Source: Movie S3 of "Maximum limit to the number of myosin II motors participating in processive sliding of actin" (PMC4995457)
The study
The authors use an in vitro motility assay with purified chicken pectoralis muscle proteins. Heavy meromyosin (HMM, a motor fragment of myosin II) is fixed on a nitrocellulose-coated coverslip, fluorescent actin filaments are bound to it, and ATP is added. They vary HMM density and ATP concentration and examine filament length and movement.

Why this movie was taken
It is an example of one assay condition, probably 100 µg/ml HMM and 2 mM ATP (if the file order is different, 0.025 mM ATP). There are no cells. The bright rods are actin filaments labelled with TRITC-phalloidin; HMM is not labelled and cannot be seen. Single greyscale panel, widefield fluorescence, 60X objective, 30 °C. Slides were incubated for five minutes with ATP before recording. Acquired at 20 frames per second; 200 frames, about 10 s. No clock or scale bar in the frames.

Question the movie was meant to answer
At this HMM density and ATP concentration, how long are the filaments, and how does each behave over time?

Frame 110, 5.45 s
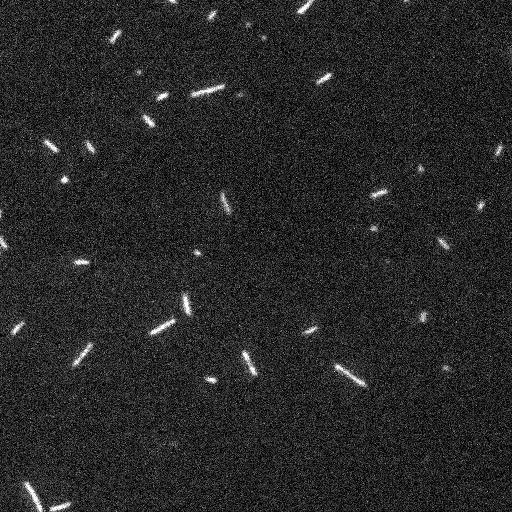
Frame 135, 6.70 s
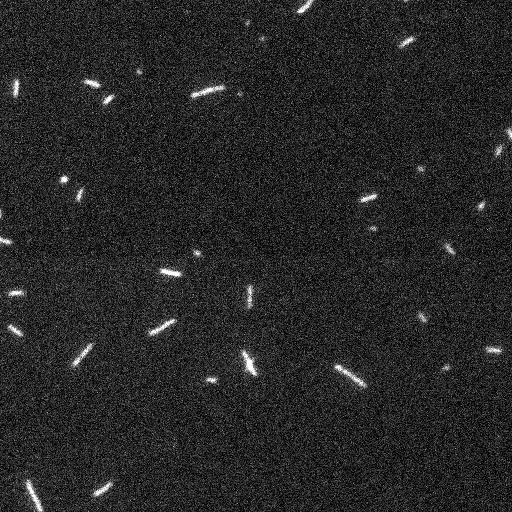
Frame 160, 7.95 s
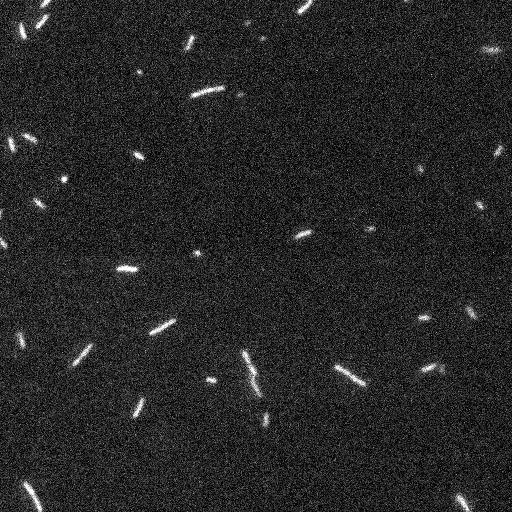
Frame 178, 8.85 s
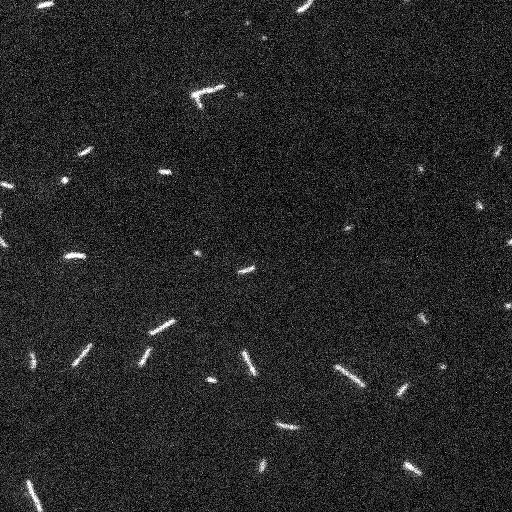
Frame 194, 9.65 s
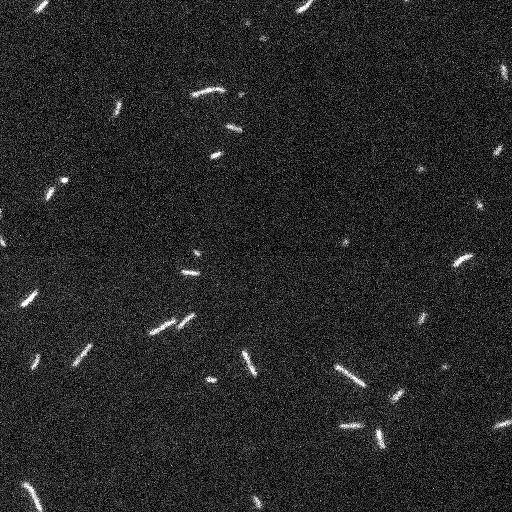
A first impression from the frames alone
Held filaments seem to act as rails that steer gliders along their axis. Seen in frames: two gliders reach the steep held rod from different directions, one from the side (6.25-6.50 s) and one from above (7.10 s). Both run along it, leave by its lower end and continue nearly in line with it (8.20 s). The early rider likewise slid the full length of another held rod, and at 9.35 s a glider lies parallel to a third with a visible gap. The second glider keeps roughly the same pace while stacked over the rod. The notes class these mainly as crossings. Established: in dense motility assays filament encounters can cause weak alignment. Inference: here alignment may occur between isolated pairs, by steric deflection of the tip or because heads beside the held rod bias it. Other encounters crossed at a large angle or turned away, so guidance is not obligatory.

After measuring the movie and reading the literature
Gliders beside stuck filaments: rails not demonstrated
In one 10-second movie, 4 of 6 examined gliding actin filaments left nearly parallel to a stuck filament, but the two most telling ones either crossed it before turning or never touched it, and a second movie showed no alignment in 11-13 encounters, so rail-like guidance is not shown.

The tests that would settle this, many encounters with long held rods and a comparison without methylcellulose, cannot be run on these movies. The one second movie that could be scored came out against the rail idea.

The main movie shows short actin filaments gliding on invisible HMM among a few held ones. Of six encounters I examined, four ended within about 20 degrees of the held rod and two did not. Four of these six had been picked by the first reader.

The details weaken the rail reading. The side arriver at the steep rod comes in at 75-87 degrees, is centred over the rod at 57 degrees, and makes most of its turn on the far side. It then runs beside only the lower 10-15 pixels. The second glider arrives already inclined at 21-34 degrees, crosses, and leaves nearly in line without slowing over the rod. The early rider does slide along the long rod, but enters end-on at a low angle. The glider beside the left rod never overlaps it: it turned through 44 of about 60 degrees while 16-30 pixels away, fell back, and became parallel at about 7-13 pixels. By an inferred scale that gap exceeds half a micrometre, beyond contact or myosin reach. Two more encounters kept 44 and 56 degrees.

Some measurements go the other way. Against phantom rods matched for entry angle, the four scorable main-movie encounters ended closer to the axis than chance (26-32 against about 54 degrees, p 0.01-0.04, uncorrected). The side arriver's 92 degree turn is in the top 3-6% of open turning, and it slowed from 2.65 to 2.08 pixels per frame at the rod. Gliders meeting each other show a slight alignment excess. But in the 1000 ug/ml movie only 1 of 11 or 2 of 13 exits were within 20 degrees, no more than chance, with short rods as a caveat. Sharp turns also occur at up to 13 places away from the long rods.

One oddity: the second glider retraced the first's path for about 45 pixels; tracks in general show no such memory.

The source text, supplement text and Figures 3 and 4 do not discuss encounters. Weak collision alignment of gliding actin, and passage of filaments over one another on glass, are already in print.

Seen: near-parallel exits, crossings and a visible gap. Untested: any cause. Ordinary crossing plus wandering leads, weak contact alignment is second, and steering at a distance is unlikely.

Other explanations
(a) Weak steric or depletion alignment on contact, about 35%; untested, as no movie lacks methylcellulose. For: the against-points above; 0.5% methylcellulose in the buffer, a crowder reported to bundle actin at high concentration (PMC2443286, abstract); simultaneous glider-glider cos2 0.43 against -0.06+/-0.28, p 0.027, and s2 0.15 against -0.02+/-0.11, p 0.05, which linked or split detections could inflate. Against: crossings, 2 of 6 large exit angles, no repeat in s2. 
(b) Guidance at a distance through heads beside the rod, under 3%: the paper's interaction band is 30 nm, the gap more than half a micrometre. 
(c) A surface lane steering both gliders at the steep rod, about 7%. For: the second retraced the first's path within 0.6-3.9 px for about 45 px (1 pair). Against: no general path memory, cos2 -0.04 against -0.01+/-0.13. 
(d) Drift or repeated frames: not supported; overlap blur does limit angles while stacked.

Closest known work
Nearest opened: PMC11129142 (passages): F-actin collisions in planar gliding assays have slight polar symmetry; excluded volume aligns nematically. Same interaction; differs in mobile, dense filaments and topography. What would be left as new is only a held partner at low density, and that is not established here. PMC9095588 (opened, passages): on lipid-bound HMM filaments stop, bend the tip and align, whereas on glass motors push filaments on top of each other, as in the crossings here. PMC7749307 (opened, passages): theory of binary collision alignment. Not opened: PMC9894751 (abstract), gliding microtubules steered by a passive actin nematic; PMC2443286 (abstract), methylcellulose bundling of actin.

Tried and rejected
Strict encounter scoring gave only 2 events in the main movie (p 0.007-0.026) and 7 in s2 (p low 0.85-0.93); too few, rerun with looser windows. Automatic following of the left-rod glider failed from a wrong seed; replaced by per-frame region measurements. The filament touching the lower left rod at frames 28-36 was dropped: curled, apparently pinned, its end touches the rod tip and then leaves. First path-memory test gave no output; rerun in faster form. Not possible with these movies: two-colour actin, with and without methylcellulose, and a large sample of encounters with long held rods.

